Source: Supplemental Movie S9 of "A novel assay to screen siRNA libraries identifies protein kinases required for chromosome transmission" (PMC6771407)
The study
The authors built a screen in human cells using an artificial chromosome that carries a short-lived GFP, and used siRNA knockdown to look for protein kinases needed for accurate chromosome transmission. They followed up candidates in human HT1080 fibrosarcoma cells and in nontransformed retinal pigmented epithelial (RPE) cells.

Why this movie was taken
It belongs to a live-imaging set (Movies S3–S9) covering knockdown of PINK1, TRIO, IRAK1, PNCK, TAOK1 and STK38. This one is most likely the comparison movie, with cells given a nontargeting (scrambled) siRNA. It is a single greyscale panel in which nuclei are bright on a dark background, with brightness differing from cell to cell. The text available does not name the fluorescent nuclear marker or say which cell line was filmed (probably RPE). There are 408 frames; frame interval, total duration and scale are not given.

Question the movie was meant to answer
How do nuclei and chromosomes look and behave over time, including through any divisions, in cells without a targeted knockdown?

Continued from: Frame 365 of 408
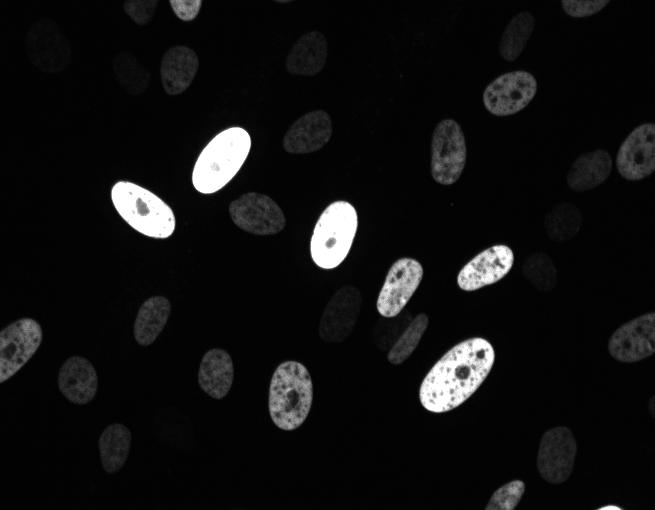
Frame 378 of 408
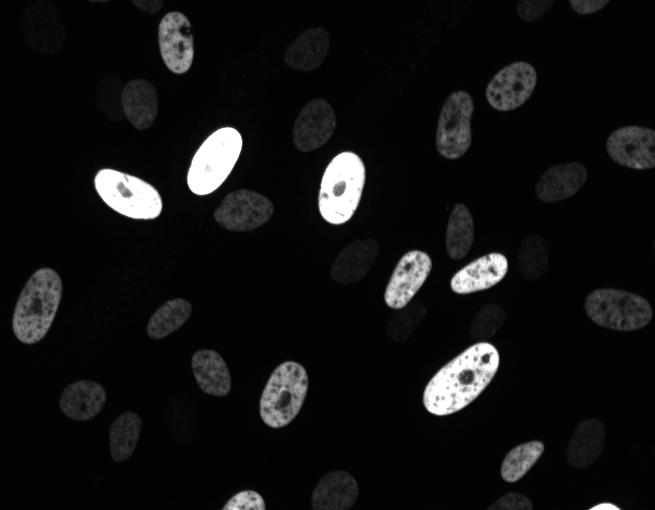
The cells remain in migrating interphase, and the small spindle-shaped nucleus shows that its narrowing was temporary. It passes through the gap between two bright neighbours, moving fastest up to about frame 374, then slows and widens beyond them. That timing strengthens squeezing as the cause, with an elastic lamina restoring its width, though turning edge-on remains possible.

The seventh division's daughters now move apart. The lower one heads down to the tip of the large bright nucleus, while its sister takes a place beside another bright cell. No bridge or micronucleus is visible, within the limits of their faint signal.

A nucleus entering at the top carries the same fixed dark mark that crossed an earlier nucleus there, and slides down past it; this is not a fold in its envelope. The left very bright nucleus regains a small slit near its nucleolus by 376–378, and a dim nucleus at upper right gains a waist, again suggesting local load. The very bright nucleus near the middle of the field creeps upward along a faint strip of cytoplasmic signal that reaches well ahead of it, probably its cell's extended front. No chromosomes condense.

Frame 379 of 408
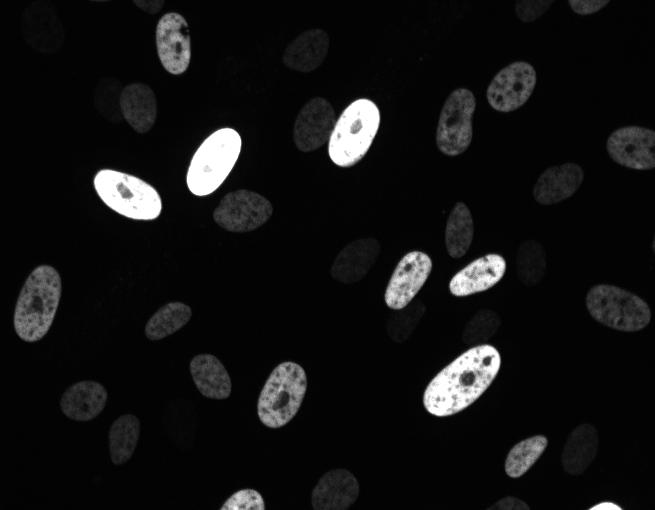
One cell abruptly pulls its nucleus forward, most likely because its trailing edge lost its grip on the substrate and recoiled. The very bright nucleus near the middle of the field travels three-quarters of its own length in a single frame, after creeping about a tenth of its length or less per frame before. Its neighbours barely shift, so a skipped frame or stage movement cannot explain it. In other migrating adherent cells, actomyosin tension builds against rear adhesions until they let go and the cell body snaps ahead. The direction fits: the nucleus jumps along the faint strip of cytoplasm that was already stretched out ahead of it. The rear and its adhesions are unlabelled, so the release itself remains a guess.

The nucleus keeps its size, oval shape, nucleolus and smaller dark spots, so the whole organelle was carried along intact. It also tilts, and the grey patch at its flank becomes a smaller spot just inside the margin, perhaps because the nucleus rolled slightly or a fold relaxed. It ends the jump alongside a dim nucleus that neither moves nor dents noticeably. No chromosomes condense.

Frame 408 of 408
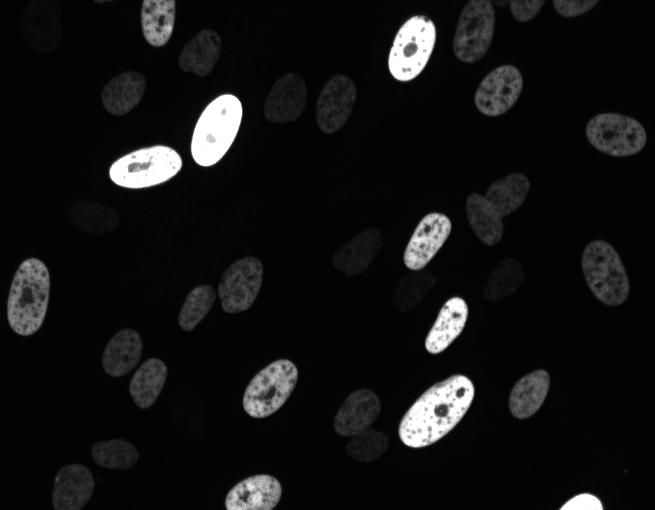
The cells finish the movie in migrating interphase, and the cell that lurched at frame 379 keeps going. Its nucleus advances another third of its length at frame 380, about an eighth at 381, slides clear of the dim neighbour by 384 and settles to a slow upward drift, oval and nucleolus intact. Fast travel that decays over a few frames fits stored tension being spent after a rear release. A faint wisp of signal lies where the rear had been, perhaps a retraction trail; the cause is still a guess.

A faint cell, probably the seventh division's lower daughter, slips along the flank of the large bright nucleus and reaches a dim neighbour by 398–408. Another passes the left very bright nucleus and emerges below it, while two dim nuclei at right begin to overlap by 403. The upper-right nucleus loses its waist by 384, so that load was brief.

No new mitosis appears. Of the seven divisions followed, six show both daughters, and none has a visible bridge, detached anaphase laggard or new micronucleus; the sixth was slow and left the field as it split. An eighth showed one daughter set only. That suggests generally faithful segregation, but faint signal and so few divisions cannot exclude rare errors.

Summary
Human cells copy their genome in interphase, condense it into chromosomes, attach these to spindle microtubules, and separate sister chromatids once the spindle checkpoint is satisfied. The marker labels nuclei, with a trace in the cytoplasm of the brightest cells, and stays on condensed chromosomes, so it is probably chromatin-bound.

Through about frame 189, the followed cells migrate in interphase. Their nuclei turn, pass one another and dent while keeping their nucleoli. One deep notch forms mainly after frame 28, is deepest around 51–60 and has all but recovered by about 180.

Seven divisions are then followed, with sister sets apart at frames 203, 207, 244, 256, 268, 288 and 341; one more daughter set enters from outside at 190. Six cells take five or six frames from nuclear break-up to split; the sixth takes ten. Followed daughters round up and enlarge in apparent early G1.

More nuclei occupy the field by frame 408, through division and probably immigration. The last frames show only migrating interphase cells.

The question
The movie answers this partly. In these probable control cells, interphase nuclei are mostly smooth ovals with nucleoli and transient dents, and mitosis proceeds without arrest. Frames 194–208, 235–248 and 333–348 show it best: granular prophase, ring or ragged cluster, metaphase plate, two separated sets, then compact daughters. Six divisions show both daughters, and none of the seven shows a visible bridge, detached anaphase laggard or new micronucleus. An apparent anaphase strand and an unequal daughter pair can be seen in the TAOK1 knockdown movie at similar contrast, so coarse errors would probably show here too.

The sixth division splits at the field edge, and the dividing nuclei are dim, so a single missegregated chromosome could be missed. Seven divisions cannot establish an error rate. Frame interval, cell line and control identity remain unconfirmed.

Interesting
1. The sixth cell, with an unusually large nucleus, takes about twice as long as the others to split, and two chromatin pieces lie off its plate at frame 281 before joining it. The delay is clear, though only one cell shows it; a checkpoint wait for late-attaching, perhaps extra, chromosomes is a moderate-confidence explanation. Imaging kinetochores and Mad2, with DNA content measured, would test it.

2. All seven followed divisions occurred in dim cells, while the brightest nucleus was followed through all 408 frames without dividing. High marker expression could slow cycling, or division could dilute the marker. Confidence is low, given the small sample. Sorting cells by expression and measuring EdU uptake, p21 and division time would test this.

3. One bright nucleus lurches three-quarters of its length at frame 379 while neighbours barely shift, along a faint strip of cytoplasm already stretched ahead, then slows over a few frames. The jump is clear; rear-adhesion release is a guess. Faster imaging with labelled paxillin and myosin, plus traction-force measurements, could show whether adhesion loss precedes it.

